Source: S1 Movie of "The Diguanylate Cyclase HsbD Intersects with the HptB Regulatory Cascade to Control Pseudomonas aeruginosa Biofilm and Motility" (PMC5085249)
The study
The authors study HsbD, an enzyme that makes the second messenger c-di-GMP, and test its relation to the HptB signalling pathway, biofilm formation and motility. They use deletion mutants, protein interaction assays, motility assays and fluorescence microscopy.

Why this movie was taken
It is one of two time-lapse movies following HsbD in live, dividing cells together with FlhF, a flagellar GTP-binding protein that controls flagellum placement. The cells are P. aeruginosa PAK wild type co-expressing HsbD-YFP (Venus; green) and FlhF-RFP (red), overlaid on phase contrast (grey). The cells sit on an agarose patch containing LB, antibiotics, 100 µM IPTG (induces HsbD-YFP) and 0.02% arabinose (presumably induces FlhF-RFP). Single panel, 31 frames, 100× objective. Frame interval and scale are not given for the movie, and no clock or scale bar is visible in the frames shown.

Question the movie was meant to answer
Where in the cell are the HsbD and FlhF signals, do they overlap, and does either distribution change as cells grow and divide?

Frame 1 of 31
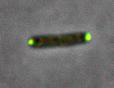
This Pseudomonas aeruginosa cell holds most of its visible HsbD at its two poles, where the surface machinery for moving and attaching is built. HsbD joins two GTP molecules into c-di-GMP, a messenger that in this species generally favours biofilm over motility; the HptB pathway, to which it may be linked, also influences that choice. FlhF, a membrane-associated GTPase, marks where the single polar flagellum is assembled. If HsbD sits beside FlhF, its c-di-GMP could be made close to the flagellum, though position alone cannot show enzyme activity or binding. Division makes this testable, because each daughter inherits one old pole and gains a new one from the septum, which has to acquire its own polar proteins.

The rod is long and slightly paler and narrower at its middle, so it is probably nearing division. HsbD-YFP forms a compact focus at each pole, larger at one end, with no comparable focus at midcell. The foci also carry FlhF-RFP-channel signal, consistent with overlap, although HsbD brightness or bleed-through could mask FlhF's true share. Fainter mixed signal along the body may be unlocalised protein. Both fusions are expressed from inducers, so native amounts may differ.

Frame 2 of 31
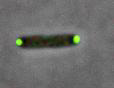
The cell keeps HsbD anchored at both poles, and the larger pole stays larger, so the asymmetry holds over this interval. The foci stay the same distance apart (within about 1%) while the whole rod shifts along its axis by about a fifth of that distance, with a slight tilt. That means no clear elongation. The mottled background does not travel with the rod, which fits movement of the cell better than stage drift, unless that pattern belongs to the optics. Foci that stay at the tips as the cell shifts suggest HsbD is held by something at the pole, though one interval cannot show whether molecules exchange.

The smaller focus now carries less FlhF-channel signal relative to HsbD, while the larger one keeps a mixed centre. FlhF may be unevenly shared between the poles, but one frame could equally reflect focus or noise. No HsbD focus has appeared at midcell, where the rod is about as slightly narrowed as before.

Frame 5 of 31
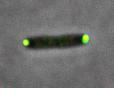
The cell is growing: the distance between its polar foci rises a little at each step, by about 3 to 4% in all. *Pseudomonas* rods generally add wall along their sides while the old caps stay largely inert, so foci that ride outward with the tips fit HsbD being held at the poles. A shallow dip now shows on one flank at midcell, perhaps early constriction, but no HsbD or FlhF focus sits there.

At the larger pole, the FlhF-channel signal has become stronger relative to HsbD and forms a patch inside the HsbD focus. FlhF may be gathering there, occupying a smaller area than HsbD. The patch shifts from the outer edge toward one side, though, and channel misalignment could cause such an offset. The smaller focus has regained some FlhF-channel signal, so its drop in frame 2 was probably fluctuation; the poles may still differ in FlhF.

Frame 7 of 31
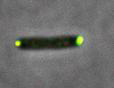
HsbD is starting to leave the smaller pole while the cell keeps elongating, its polar foci another 3 to 4% apart. HsbD-YFP at that focus falls by about a fifth over these frames, and the focus becomes more compact; display saturation probably hides part of the loss. FlhF-channel signal there changes little, so its rising share reflects departing HsbD rather than arriving FlhF.

The larger pole behaves differently: its HsbD signal does not fall, while its FlhF-channel signal rises by about 30% and now fills most of the HsbD focus, so the smaller FlhF patch described earlier was not a stable feature. Bleaching should have dimmed HsbD at both poles, although saturation could mask a decline at the larger one, and bleed-through from unseen HsbD gain there could raise the FlhF channel. In other polarly flagellated bacteria, FlhF goes from one pole to both before division (PMC8009987), but here both poles already carry it.

The shallow narrowing at midcell persists without clearly deepening, so a septum is possible but not established, and no HsbD or FlhF focus has formed there.

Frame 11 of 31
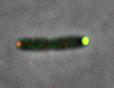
The cell loses most of its HsbD from one pole while keeping it at the other, as it begins to constrict. HsbD-YFP at the smaller focus falls in every frame of this interval, by more than 80% in all, leaving mainly FlhF-channel signal, while the opposite focus stays bright with both. Bleaching or defocus should affect both poles, so selective release or degradation of HsbD is more likely, although saturation could hide some decline at the larger focus. A candidate cause is its partner HsbA: phosphorylated HsbA binds HsbD and promotes its polar localisation (PMC6482189), so losing that form at one pole could free HsbD; HsbA is not imaged here. The remaining signal shows that FlhF there was not merely HsbD bleed-through, and that FlhF's presence alone does not keep HsbD at a pole.

A notch has deepened on both flanks at midcell, so the cell is probably constricting, while the poles have moved a further 9% or so apart. The shallow midcell narrowing seen from the start may have been its first sign. Most of the HsbD had gone before the notch became clear. No focus marks the constriction yet. If this asymmetry lasts, the daughters would inherit different polar HsbD, and perhaps different c-di-GMP levels, which are not measured here.

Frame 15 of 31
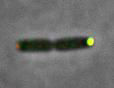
The cell is now clearly dividing: the notch on both flanks deepens step by step into a neck near midcell. In Gram-negative rods, an FtsZ-guided machine builds septal wall here and draws the envelope inward, making the new poles. The halves still look connected, and the old poles have moved another 8% or so apart, so elongation continues alongside constriction.

HsbD remains strongly concentrated at one old pole, together with FlhF signal, and does not visibly return to the other. Its loss there is therefore more than a brief fluctuation, and the two halves are heading for unequal shares of polar HsbD. The HsbD-poor pole keeps a weak FlhF signal that varies between frames and ends as a thin, dimmer cap, too unsteady to call a loss.

Neither protein forms a focus at the neck. Constriction this far has thus not visibly recruited them; they may arrive later, once the new poles mature.

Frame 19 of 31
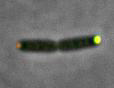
The two halves are becoming separate compartments while both still grow. The neck narrows and turns paler, as expected if septal wall closure leaves little cytoplasm there, though phase contrast cannot show whether the cytoplasm has sealed. Each half lengthens by about 8%, so the uneven HsbD distribution brings no visible difference in growth. The HsbD-rich half also tilts slightly further at the neck, probably because the thinned junction bends as growth pushes the halves apart on the agarose.

HsbD stays concentrated with FlhF signal at the same old pole. At the opposite pole, FlhF remains visible throughout and ends as a brighter, more compact focus, so the dim cap in frame 15 was not the start of its loss. The focus has a pale centre, which could include a little HsbD or just the grey phase background; strong HsbD recovery is not evident. A faint FlhF-channel tint at the neck appears and vanishes, so neither protein is established at the forming new poles.

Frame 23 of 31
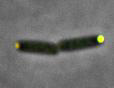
HsbD begins returning to the pole that lost it while the daughters are still joined. At that old pole, HsbD signal rises unevenly over frames 20 to 22, then more strongly in the last frame, when FlhF and HsbD become a near-even mixture. FlhF signal there also increases, but by less, so HsbD's share grows. Refilling therefore does not wait for visible separation, though the cytoplasm may already have been sealed in two, which phase contrast cannot show. The opposite old pole keeps its bright, near-saturated HsbD with FlhF, so the daughters are still unequal.

The two have probably come apart by the last frame. They stay joined and lengthen gradually, then their facing ends slip sideways past each other, leaving an offset step where the neck was. An intact neck would resist that slip, so the last shared envelope has probably been cut. In other Gram-negative rods, amidases split the septal wall so the outer membrane can close between the daughters. Pressure from growth against the agarose could supply the push; the daughters still touch, so a thin link cannot be excluded.

A faint FlhF-channel tint shows at the neck again in frame 21 but does not last, so neither new pole has a distinct focus yet.

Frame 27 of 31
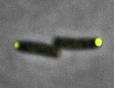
The daughters have separated, and HsbD is returning to the old pole that lost it. Their facing ends slide past one another until they overlap side by side, which a shared envelope would not allow. Growth against the agarose probably drives this, as the old poles no longer move apart.

At the depleted old pole, the mixture shifts stepwise from FlhF toward HsbD, leaving a compact HsbD-rich focus. This trend supports the return suggested in frame 23, so the HsbD loss around division was temporary. New synthesis or recapture of diffuse HsbD could refill the site, perhaps once a cell-cycle block lifts. The sister's old pole stays much brighter, so the inequality is reduced but not erased.

In the refilling daughter, the new pole gains a faint FlhF cap, clearest in frame 26 and then weaker and more mixed. FlhF may be arriving there before HsbD, though so weak a signal is not yet a stable focus. The sister's new pole shows no comparable cap.

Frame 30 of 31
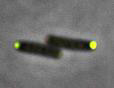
HsbD keeps building up at the old pole that had lost it: its focus grows larger and brighter, clearest in the last two frames, with HsbD increasingly outweighing FlhF. The sister's old pole stays brighter, so the daughters remain unequal, although possible saturation there prevents measuring the gap.

The new poles may now be acquiring polar proteins. A faint FlhF tint appears at the sister's new pole and lasts three frames, so both daughters now show FlhF-channel signal at their division-derived ends. In the refilling daughter, the cap stays mixed, then shifts toward HsbD in the last frame. FlhF before HsbD remains plausible, but signals this weak at cell edges could be channel misalignment.

The sister swings almost parallel to its neighbour and slides further alongside it, mostly in one step, then stops. That brings the old poles closer, so steady growth, my earlier explanation, is insufficient; released bending stress, surface adhesion or pili could contribute.

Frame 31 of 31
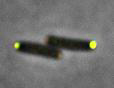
Both daughters keep HsbD and FlhF at their old poles, while their new poles remain immature. Cell positions and the distance between old poles barely change, so the slide has settled. At the refilled old pole, FlhF-channel signal rises by about a third while HsbD gains only slightly, though HsbD is now partly saturated, so HsbD's growing excess there did not visibly continue.

At the same daughter's new pole, the faint cap turns from HsbD-leaning back to FlhF-leaning, so the HsbD shift in frame 30 was not lasting arrival. The sister's FlhF tint persists. FlhF arriving at new poles before HsbD therefore remains plausible, but one daughter's two poles shifted toward FlhF together, which channel fluctuation could explain.

Across the movie, the two signals overlap at old poles, HsbD left one before and during early constriction and began returning shortly before the daughters visibly separated, and neither formed a stable focus at the septum. Polar HsbD is thus dynamic and shared unequally, at least in this single cell; c-di-GMP output and direct binding to FlhF remain untested here.

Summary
HsbD makes c-di-GMP, a messenger that in this species generally favours biofilm over motility; FlhF marks where the polar flagellum is built. This *P. aeruginosa* cell starts with both proteins at its two poles, HsbD more abundant at one (frame 1). As the rod elongates, the foci travel with the tips, so something at the poles probably holds HsbD (frames 1–7). HsbD then drains from one pole over about six frames, starting before constriction is clear, and leaves a weak FlhF signal; the other pole keeps both (frames 5–11). Both halves go on growing as the neck forms (frames 11–19). HsbD begins to return to the depleted pole while the halves are still joined (frames 19–22). The daughters probably separate around frame 23 and clearly lie side by side by frame 27, and HsbD goes on refilling that pole, by new synthesis or recapture, but the sister's pole stays brighter (frames 23–31). The division-derived poles gain only faint, mainly FlhF-channel caps. With no stated interval or clock, frame numbers are the only times available.

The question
The movie answers this partly. HsbD and FlhF signals are mainly at the old poles and overlap there (frames 1, 7, 27 and 31), although saturation, bleed-through and diffraction limit what overlap proves; direct binding is not shown. HsbD's distribution changes most clearly: it becomes nearly unipolar around the onset of constriction (frames 11–18), then bipolar again across the daughter pair (frames 23–31). FlhF persists at the depleted pole, weakest around frames 15–17, and roughly doubles in signal at the HsbD-rich pole by frame 19, so the overlap is not constant; that pole's HsbD is saturated, so bleed-through could add to its rise. Neither protein forms a stable septal focus here, and FlhF at new poles is tentative. In the study's companion movie, a second cell also loses HsbD from one pole before clear constriction while FlhF stays, but HsbD recovers little by the end, and FlhF forms a lasting band at the late division site with little HsbD. With two cells expressing both fusions from inducers, generality and native behaviour remain open.

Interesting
First, HsbD leaves only one pole before division, then returns there. The loss recurs in the companion cell; the full return is seen only in this one. I am fairly confident of the change, since simple bleaching would not reverse, but not of its cause. Phosphorylated HsbA binds HsbD and promotes its polar localisation (PMC6482189), and the pole protein FimV holds another diguanylate cyclase, DgcP (PMC7033161), so a change in either could release HsbD. Tracking many native-level fusions over two generations, with photobleaching and *hsbA*, *hptB* and *fimV* mutants, would test this.

Second, FlhF signal remains where HsbD is depleted, and faint FlhF-channel caps appear at new poles without a stable HsbD focus (frames 26–31). FlhF may arrive first but not be enough to hold HsbD. I am fairly confident about the old pole; for new poles the companion cell's band supports the idea, but the caps here are weak. Separate channels with bead alignment, and HsbD imaging in an *flhF* deletion, would test it.

Third, the daughters begin with unequal polar HsbD, which could bias them towards different c-di-GMP levels and surface behaviour. The c-di-GMP-degrading enzyme Pch is already known to pass mainly to one daughter, the one with the flagellum, and lowers its c-di-GMP (PMC3861689); whether HsbD adds to or opposes that difference is unknown. The inequality is clear; its consequence is speculative. A c-di-GMP reporter with sister-cell motility tracking, compared with catalytically inactive HsbD, would test it.

